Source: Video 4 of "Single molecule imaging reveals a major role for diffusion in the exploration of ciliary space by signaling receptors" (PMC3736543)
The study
The authors film primary cilia of live cultured mouse kidney cells (IMCD3, inner medullary collecting duct), following single signalling receptors and IFT trains, the motor-driven assemblies that travel along the cilium's microtubules. They perturb motors or membrane proteins and compare the movements.

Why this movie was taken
It belongs to the test of whether IFT train movement depends on membrane proteins being free to move. Cells received wheat germ agglutinin (WGA), a multivalent lectin used to cross-link glycosylated surface proteins in the ciliary membrane. Grey signal is GFP-IFT88, an IFT component; bright foci along the cilium mark IFT trains. Left panel (−WGA): before treatment. Right panel (+WGA): after 10 min of WGA. Whether both panels show the same cilium is not stated outright, and the ends are not labelled. The printed clock runs from 0.0 to 29.5 s, about 0.5 s per frame (60 frames). Scale bar 2 µm.

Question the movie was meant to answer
How do GFP-IFT88 foci behave along the cilium before and after WGA treatment, and is there any difference between the two?

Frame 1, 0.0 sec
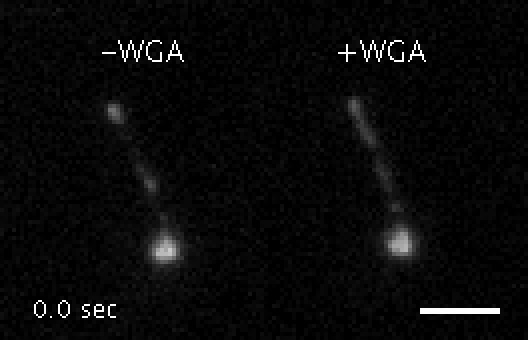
Each primary cilium here is a membrane-sheathed microtubule axoneme, roughly 3.5–4 µm long, projecting from a kidney collecting duct cell. IFT88 belongs to the IFT-B complex, which assembles with other IFT proteins into trains. From other work, kinesin-2 carries trains from base to tip, where they are remodelled, and dynein-2 returns them. Trains run in the narrow gap between axoneme and membrane and can bind membrane proteins, so their movement might be coupled to membrane protein mobility. WGA tests this: by cross-linking surface glycoproteins it should immobilise many of them, and if trains need freely moving membrane partners, they should slow or stall.

At the start, GFP-IFT88 is concentrated at one end of each cilium, probably the base, where IFT proteins typically pool around the basal body before entry. Before WGA, a separate focus sits at the opposite end, presumably trains turning over at the tip, and an elongated focus lies partway along the shaft, probably one train or several unresolved ones. After 10 min of WGA, IFT88 still occupies the whole shaft, in a more continuous, faintly beaded line. Cross-linking has therefore not emptied the cilium of IFT88, but a single frame cannot separate moving trains from stalled ones, and the smoother distribution may be only momentary.

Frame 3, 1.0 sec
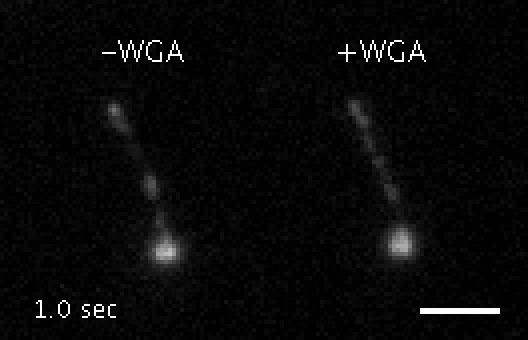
IFT88 redistributes along both cilia within one second, so trains are probably moving with or without WGA, though two half-second steps are too few to fix a speed.

Before WGA, the basal pool first bulges toward the shaft, then a faint extension appears just above it, as expected if kinesin-2 is pulling a new train into the cilium. A retrograde train merging with the pool could look similar. The mid-shaft focus becomes more compact with little net displacement, perhaps a paused train or opposing trains overlapping. IFT88 at the presumed tip now extends back along the shaft, which could be a train departing or one arriving.

After WGA, the brighter distal stretch shifts toward the presumed tip, and a focus becomes distinct above the base. The line has broken into beads, so its earlier smoothness was indeed momentary. These changes argue against a complete stall of IFT under cross-linking, but following individual foci for longer is needed to test for slowing.

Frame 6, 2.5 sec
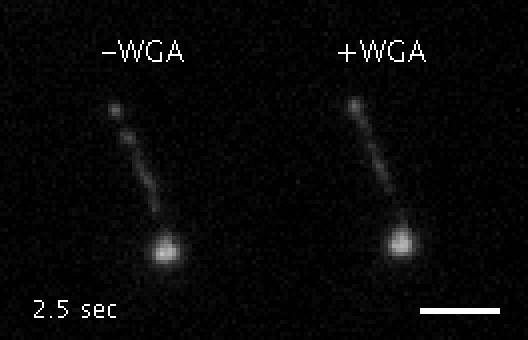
IFT now runs both ways before WGA. The IFT88 extension above the base detaches from the pool, and by 1.5 s the mid-shaft focus has lengthened toward it. By 2.0 s that signal is compact and farther from the base, across a nearly dark gap. This favours a kinesin-2-driven train leaving the base, at very roughly 0.8 µm/s if these are the same particles, over the retrograde merger raised earlier. Meanwhile the IFT88 that had extended back from the tip draws away from it and by 2.5 s is a separate focus about 0.7–0.8 µm short of the tip. That slow, steady withdrawal suggests a dynein-2-driven train returning, at roughly 0.25 µm/s.

After WGA, two shaft foci each shift about 0.4 µm tipward by 2.0 s, then blur into a more continuous streak whose brightest part lies nearer the base, perhaps as trains cross. IFT88 near the tip condenses into a compact focus, probably by train arrival, while faint signal appears above the base. Cross-linking has not stopped redistribution, but the smaller early shifts involve too few, poorly resolved foci to establish slowing.

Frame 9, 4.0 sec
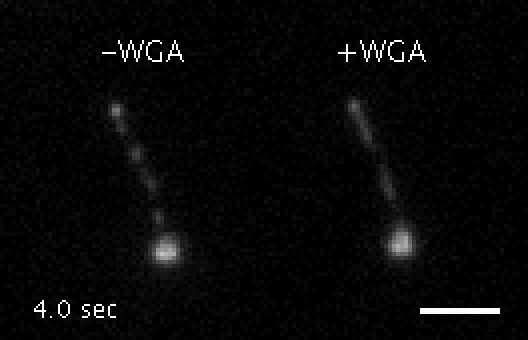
A train returning from the tip continues toward the base before WGA, alongside the tip-directed run seen earlier. The focus short of the tip moves about 0.4 µm nearer the base between 2.5 and 4.0 s, at the same roughly 0.25 µm/s as before. Its elongation at 3.0 s probably marks the outgoing train passing it, because a second focus lies just below it then. IFT88 lower on the shaft also draws toward the basal pool, from about 1.1 to 0.8 µm, and ends as a separate focus just above it. Dynein-2 would explain both returns, although the lower focus could instead be a new train leaving the base.

After WGA, a mid-shaft bead moves from about 2.15 µm above the base at 3.0 s to about 1.95 µm at 3.5 s and joins proximal signal that is nearer the base by 4.0 s, while another stretch reaches back from the presumed tip. This suggests dynein-2 return under cross-linking at a similar slow rate. The basal pool bulges toward the shaft at 3.0–3.5 s, perhaps loading a train, with no clear departure. One short track in each cilium establishes no speed difference.

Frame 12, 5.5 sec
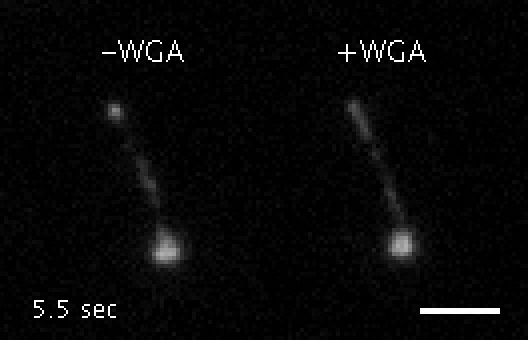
Returning IFT trains now best explain the focus left just above the base before WGA. Rather than climbing the shaft, its IFT88 becomes continuous with the basal pool by 4.5 s, fades along the shaft at 5.0 s and ends as a bulge on the pool. That weakens the new-train alternative from the last note, although a train loading at the same moment could contribute. The train coming back from the tip keeps descending at roughly 0.25 µm/s and merges with the mid-shaft IFT88 by 5.5 s, forming a streak. IFT88 behind the tip drops away and the tip focus brightens, as if the tipward train had arrived.

After WGA, the proximal stretch condenses about 1.5 µm above the base at 4.5 s, then lengthens baseward until it nearly bridges to the basal pool. It continues the bead followed since 3.0 s, so one dynein-2-driven train descending at about 0.3 µm/s is the simplest reading, though trains entering from the base could also fill the proximal gap. A faint bead appears below the persistent distal stretch. Return thus proceeds under cross-linking at about the untreated rate.

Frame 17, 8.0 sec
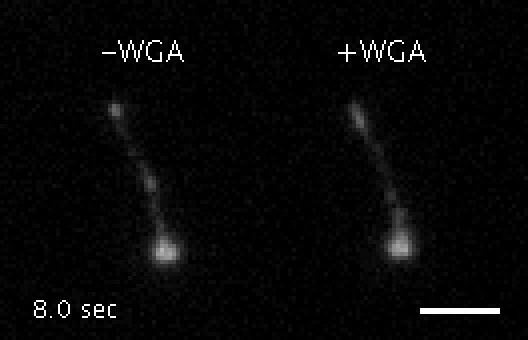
IFT trains keep loading at the base before WGA, and this interval gives the clearest departure yet. The bulge on the basal pool rises at 6.0 s, separates as a faint focus by 6.5 s and apparently joins the lower end of the mid-shaft IFT88 by 7.0 s, at very roughly 0.6 µm/s if it is one train. The bulge at 5.5 s was therefore probably, at least in part, a departing train, not only the returning one I favoured. The mid-shaft focus itself stays about 1.7 µm from the base, suggesting a paused train or repeated crossings. By 8.0 s IFT88 links it faintly to base and tip, while the tip focus dims, perhaps as trains leave.

After WGA, proximal IFT88 gathers near the base and becomes continuous with the pool by 7.0 s, consistent with dynein-2 return. A thick neck then grows from the pool, perhaps a new train loading or another arriving. Distal IFT88 remains near the tip and condenses. Cross-linked cilia thus still exchange IFT88 at the base, but a fair speed comparison needs longer tracks.

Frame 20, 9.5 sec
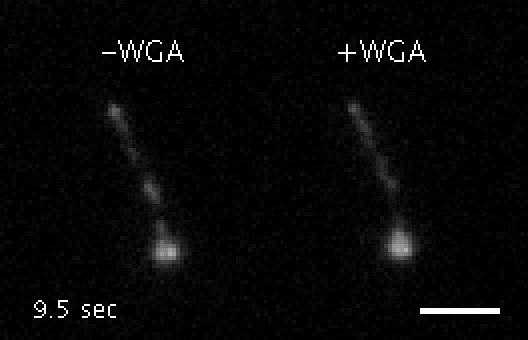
IFT runs in separate trains before WGA, which clarifies the mid-shaft signal. By 8.5 s two more foci flank the nearly stationary mid-shaft one. The upper advances tipward by 9.0 s, at very roughly 0.6 µm/s, and by 9.5 s IFT88 stretches back from the tip, as if an arriving train overlaps one leaving. The lower focus disappears as the mid-shaft focus brightens and the basal pool bulges, so it may have joined either. The bulge then extends into the shaft, probably a new train loading.

After WGA, the neck shortens back toward the pool, while the lower edge of the faint shaft signal moves about 0.5 µm tipward from 8.5 to 9.5 s, consistent with a departing train. The long-lived distal IFT88 spreads baseward, as dynein-2-driven return would produce, so it was not permanently trapped by cross-linking. Both directions therefore remain plausible under WGA, at rates too uncertain to distinguish from the untreated cilium.

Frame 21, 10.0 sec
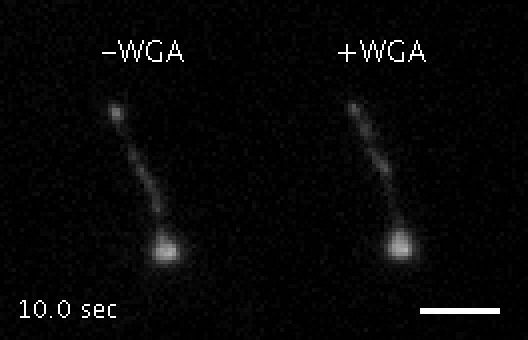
The mid-shaft IFT88 before WGA behaves like several overlapping trains rather than one paused train. Within half a second the compact focus gives way to a dimmer streak along the middle of the shaft, as expected if trains that were crossing move apart. The extension above the basal pool shrinks to a bulge while the streak's lower end sits about 0.3 µm farther up than that extension reached. This fits the loading train having left the base, although a baseward train from the mid-shaft cluster could also supply that signal. IFT88 behind the tip thins to leave a compact tip focus, probably by trains both arriving and returning.

After WGA, the proximal bead is replaced by a brighter one about 0.5 µm nearer the tip, extending the tipward shift seen since 8.5 s. A kinesin-2-driven train is therefore likely despite cross-linking, at a rate comparable to untreated runs, though overlap with IFT88 already there could exaggerate this step. Faint IFT88 still reaches the base.

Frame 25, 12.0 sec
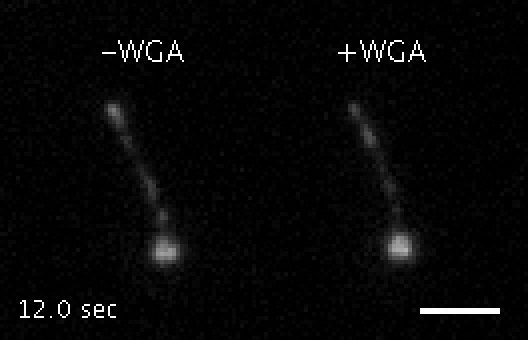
Before WGA, the mid-shaft IFT88 resolves into separate trains, supporting the overlap reading. Two foci separate by 10.5 s. The upper moves about 0.4 µm tipward by 11.0 s, then seems to join the tip pool, which elongates and brightens as if a kinesin-2-driven train has arrived, at roughly 0.9 µm/s. A second may follow, because a faint focus reappears behind the tip at 12.0 s. Near the base, IFT88 forms a neck and then a distinct focus above the pool, which could be a departing train or a dynein-2-driven return.

After WGA, the tipward bead gives the longest track so far, advancing fairly steadily about 0.8 µm in 2 s (roughly 0.4 µm/s). A dimmer focus moves baseward from mid-shaft after 11.0 s, so cross-linking has probably spared both directions. The tipward rate is lower than my previous single-step comparison implied, but one bead overlapping other IFT88 cannot establish slowing.

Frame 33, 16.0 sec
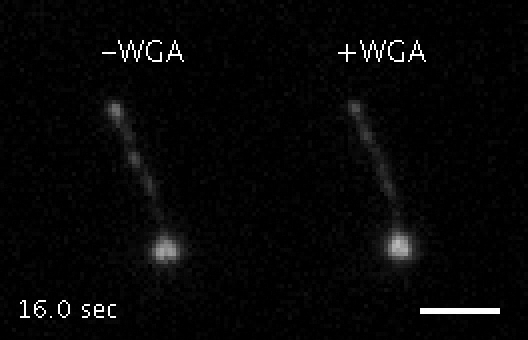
Under cross-linking, IFT completes a run in each direction. The tipward IFT88 bead followed since 9.5 s advances again at 12.5 s and merges with the tip signal by 13.5 s, still near 0.4 µm/s, as if a kinesin-2-driven train has arrived. The dimmer focus creeps baseward, apparently slower, and becomes continuous with the basal pool by 14.0–14.5 s, favouring dynein-2 return. IFT88 then reappears behind the tip and along the proximal shaft, probably as trains turn over at both ends.

Before WGA, IFT88 behind the tip extends about 0.5 µm baseward from 13.5 to 14.5 s, suggesting return. A compact focus sits about 1.6–1.7 µm from the base over that same second, so a paused train is again plausible alongside the overlap I favoured. It then lengthens and resolves into two foci. The upper lies about 0.9 µm farther tipward by 16.0 s (roughly 0.6 µm/s if it left that site), though a train returning from the tip could supply it. WGA has not blocked IFT; slowing remains unproven.

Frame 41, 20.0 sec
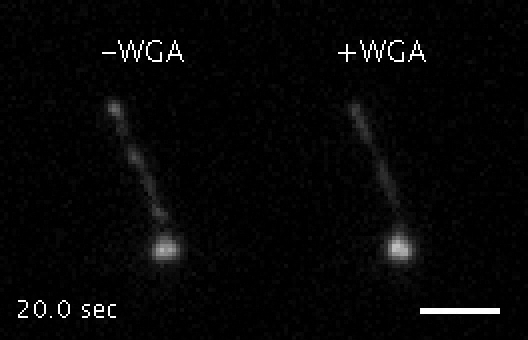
IFT in the untreated cilium mixes stationary IFT88 with running trains. A focus 1.6–1.7 µm from the base, where earlier signals lingered, holds its place from 16.0 to 18.5 s, while IFT88 clears from the shaft below it. Its isolation favours a paused train, or IFT88 held at a fixed site, over my repeated-crossings explanation. A fixed site gains support because some signal has stayed there throughout, brightening and dimming as trains pass. The upper focus drifts only about 0.2–0.3 µm tipward, then starts baseward after 19.0 s, so it may be pausing or turning back. By 19.5 s a neck rises from the basal pool, and at 20.0 s a separate focus lies just above it, probably a kinesin-2-driven departure (roughly 0.6 µm/s), though a train descending from mid-shaft could contribute.

After WGA, IFT88 behind the tip condenses into one focus that shifts baseward by about 0.9 µm over 3.5 s. It hesitates near 17–18.5 s, where a tipward signal from the proximal shaft appears to meet it. This suggests dynein-2 return at about 0.25–0.3 µm/s overall, matching the untreated return of 1.0–5.5 s, so this slow track cannot be attributed to cross-linking.

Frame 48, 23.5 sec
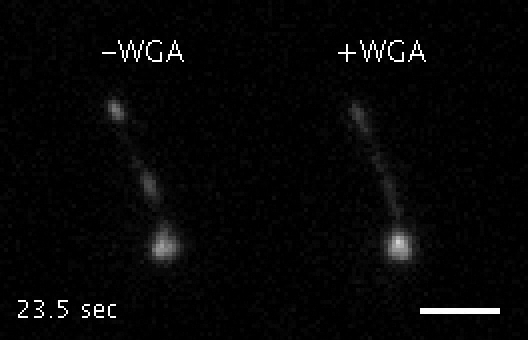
IFT trains going opposite ways probably cross in the untreated cilium. The focus just above the base at 20.0 s climbs to about 1.4 µm by 20.5 s, confirming a departure, and meets the mid-shaft focus coming down by 21.0 s. By 22.0 s IFT88 extends tipward from the merged signal. A small focus lies just short of the tip at 23.0 s and then joins it, giving roughly 0.8 µm/s if one kinesin-2-driven train ran through. The descending focus slows briefly during the crossing, then continues to about 1.7 µm from the base, where earlier IFT88 lingered, and the basal pool bulges again. Identities could have swapped at the overlap, but this descent averages about 0.25 µm/s, like the slow track under WGA, so slow return does not require cross-linking.

After WGA, the focus that left the tip region keeps descending at the same pace, from about 1.8 to 0.9 µm, and becomes continuous with the pool by 23.0–23.5 s. That completes a dynein-2-like return along most of the shaft despite cross-linking, though loading trains may contribute near the base. IFT88 behind the tip condenses but persists.

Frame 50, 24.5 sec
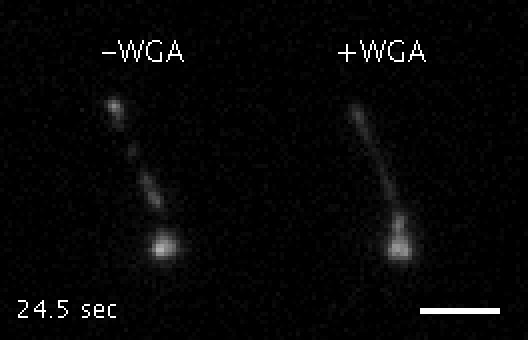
IFT after WGA gives its clearest loading event yet. IFT88 first sits as a bright spot at the shaft side of the basal pool. It lengthens into a thick neck by 24.0 s and forms a focus about 0.5–0.7 µm above the pool by 24.5 s, its leading part advancing at roughly 0.5 µm/s. The pool dims meanwhile, by about 15% within a second, and the neck is much brighter than the shaft signal above it, so a kinesin-2-driven departure fits better than a returning train. Cross-linking has thus not blocked entry.

Before WGA, the mid-shaft focus stretches into a streak, then resolves into parts about 1.3 and 1.8 µm from the base. The lower, brighter part carries on the descent seen since 19.0 s, at a similar or briefly faster rate, so it is most simply the returning train passing beyond the site where IFT88 has lingered, leaving dimmer signal behind. The bulge disappears from the pool, so a departing train could also contribute. A faint focus about 2.6 µm up may be a train continuing tipward.

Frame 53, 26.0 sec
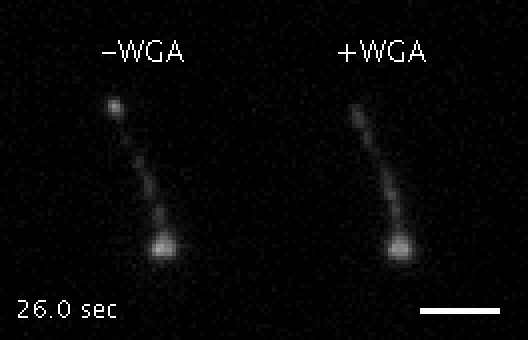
An IFT train is now moving up the WGA-treated cilium, confirming the departure seen at 24.5 s. The bright neck thins as its IFT88 extends into the shaft. The signal's brightest part goes from about 0.6 to 1.3 µm above the basal pool in 1.5 s (roughly 0.5 µm/s), and its leading end nears 2 µm. Kinesin-2 transport explains this best, although IFT88 already on the shaft blurs the front. IFT88 also stretches back from the tip and breaks into a faint bead, possibly a returning train.

Before WGA, the returning train continues from about 1.3 to 0.9 µm above the base (roughly 0.25 µm/s). Since 19.0 s it has covered about 1.8 µm at nearly that average rate, one of the longest dynein-2-like runs so far. The upper part stays near 1.6–1.8 µm, again suggesting a pause or IFT88 held in place. Faint IFT88 draws away from the tip at about 0.3 µm/s. The treated train's tipward rate falls at the low end of the untreated estimates, but one blurred front does not establish slowing.

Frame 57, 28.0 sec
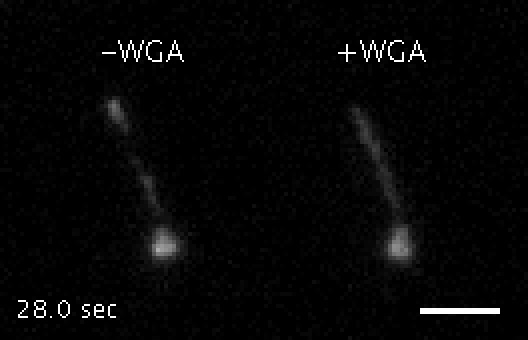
Both cilia now carry a tipward IFT train, probably kinesin-2-driven, at similar estimated speeds. After WGA, the train signal entering from the base splits in two. The upper focus moves from about 2.0 to 2.6 µm above the pool between 26.5 and 27.5 s (roughly 0.6 µm/s), then blends into a streak reaching the tip, so its arrival is unresolved. The lower focus barely moves until 27.0 s, then follows from about 1.3 to 1.8 µm by 28.0 s, as a trailing train would. The basal pool bulges toward the shaft again, from loading or return.

Before WGA, a faint focus steps from about 2.3 to 3.0 µm by 27.5 s, hesitating once, and then IFT88 behind the tip elongates, suggesting arrival at roughly 0.5 µm/s; a departing train could contribute to that elongation. The descending IFT88 becomes a neck on the basal pool and retracts into it, completing the dynein-2-like return, while the focus near 1.7–1.8 µm persists. Pausing and running thus appear with and without cross-linking, and these tracks show no clear slowing.

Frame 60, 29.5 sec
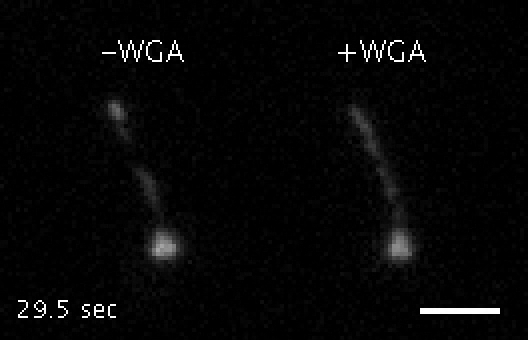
IFT is still running in both cilia at the end of the movie. After WGA, the trailing focus left by the split climbs from about 1.9 to 2.15 µm by 29.0 s, consistent with continued kinesin-2 transport. The bulge on the basal pool grows into a neck by 28.5 s, and a focus lies about 1.0 µm up at 29.0 s. At 29.5 s signal is strongest near 1.4 µm, but a faint focus was already there, so a new departure is likely rather than tracked. IFT88 behind the tip lengthens baseward by about 0.4–0.5 µm from 28.5 to 29.5 s, probably dynein-2-driven return, though an arriving train could overlap it.

Before WGA, IFT88 extends from the tip by a similar amount over the same second. The focus near 1.7 µm remains, and a fainter one above it drifts baseward and merges, again consistent with pausing or slow return.

Over 30 s, entry and both directions of travel persist with WGA, with baseward speeds alike and tipward speeds overlapping but tending lower. IFT therefore probably does not require freely mobile membrane proteins. These frames do not show how completely WGA immobilised them, and a modest effect on tipward speed remains possible.

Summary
GFP-IFT88 marks IFT-B trains moving between a bright pool, probably at the ciliary base, and the opposite end, presumably the tip. From other work, kinesin-2 drives trains tipward and dynein-2 drives their return.

Before WGA, probable trains leave the pool at 1.0–2.0, 6.0–7.0 and 19.5–20.5 s. One train returns from the tip at 1.0–5.5 s, and another descends from mid-shaft into the pool at 19.0–28.0 s, crossing an outgoing train near 21.0 s. Probable arrivals elongate the tip signal at 11.0–12.0 s. A focus 1.6–1.7 µm from the base stays throughout.

After WGA, a bead descends at 2.5–7.0 s. A tipward train seen from 8.5 s reaches the tip signal by 13.5 s, and a dimmer focus joins the base by 14.0–14.5 s. Another returns from behind the tip to the base at 15.0–23.5 s. A bright train enters from the base at 23.5–26.0 s and resolves into two tipward foci. Cross-linking therefore leaves entry, two-way travel and probably turnover at the tip running.

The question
IFT88 foci move both ways along the cilium with and without WGA. Baseward tracks are nearly identical, about 0.25–0.3 µm/s in both. Tipward estimates overlap but tend lower after WGA: about 0.5–0.9 µm/s before and 0.3–0.7 µm/s after. In other IMCD3 lines, several IFT proteins average about 0.4–0.45 µm/s each way (PMC4171540), so the treated tipward rates are not unusually slow. The best evidence after WGA is at 8.5–14.5 and 15.0–28.0 s, compared with 0.0–5.5, 10.5–12.0 and 19.0–28.0 s before.

The movie clearly shows that IFT does not stop, but only partly answers whether it is unchanged. Tracks are few and overlapping, and the panels may show different cilia, so the tipward difference is only a hint. Membrane protein immobilisation is not visible here. In the companion bleaching movie, however, the receptor SSTR3 regained about three quarters of its relative signal in an untreated cilium within 60 s and essentially none in a WGA-treated one. Together they suggest that trains keep moving when at least one membrane receptor cannot.

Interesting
1. Before WGA, IFT88 about 1.6–1.7 µm from the base never disappears, while trains pass through and brighten it. This could be IFT88 held at an axonemal feature, such as ending microtubule doublets, or trains stalled by attached membrane proteins; *Chlamydomonas* trains pause when their membrane glycoproteins adhere to a surface (PMC3679542). I am fairly sure of the persistence but unsure of the cause. Kymographs of many cilia, local photobleaching and correlative electron tomography would test this.

2. IFT88 forms a compact tip focus before WGA, but a longer, more continuous distal streak after it (0.0, 5.5 and 29.5 s); signal just behind the tip is about a quarter of the tip focus before and three quarters after. Cross-linking might alter train size or tip remodelling. Confidence is high in the difference but low in the cause, because these may be different cilia and tilt could contribute. Paired imaging with mock treatment and tip photobleaching would help.

3. After WGA, the basal pool dims as a bright neck enters the shaft at 23.5–24.5 s, then two foci climb separately by 28.0 s. The pool may release a large train that divides, or a convoy of several. Confidence in this entry is fairly high, but in true splitting low. Photoactivating basal IFT88 and tracking it at higher resolution could distinguish these.

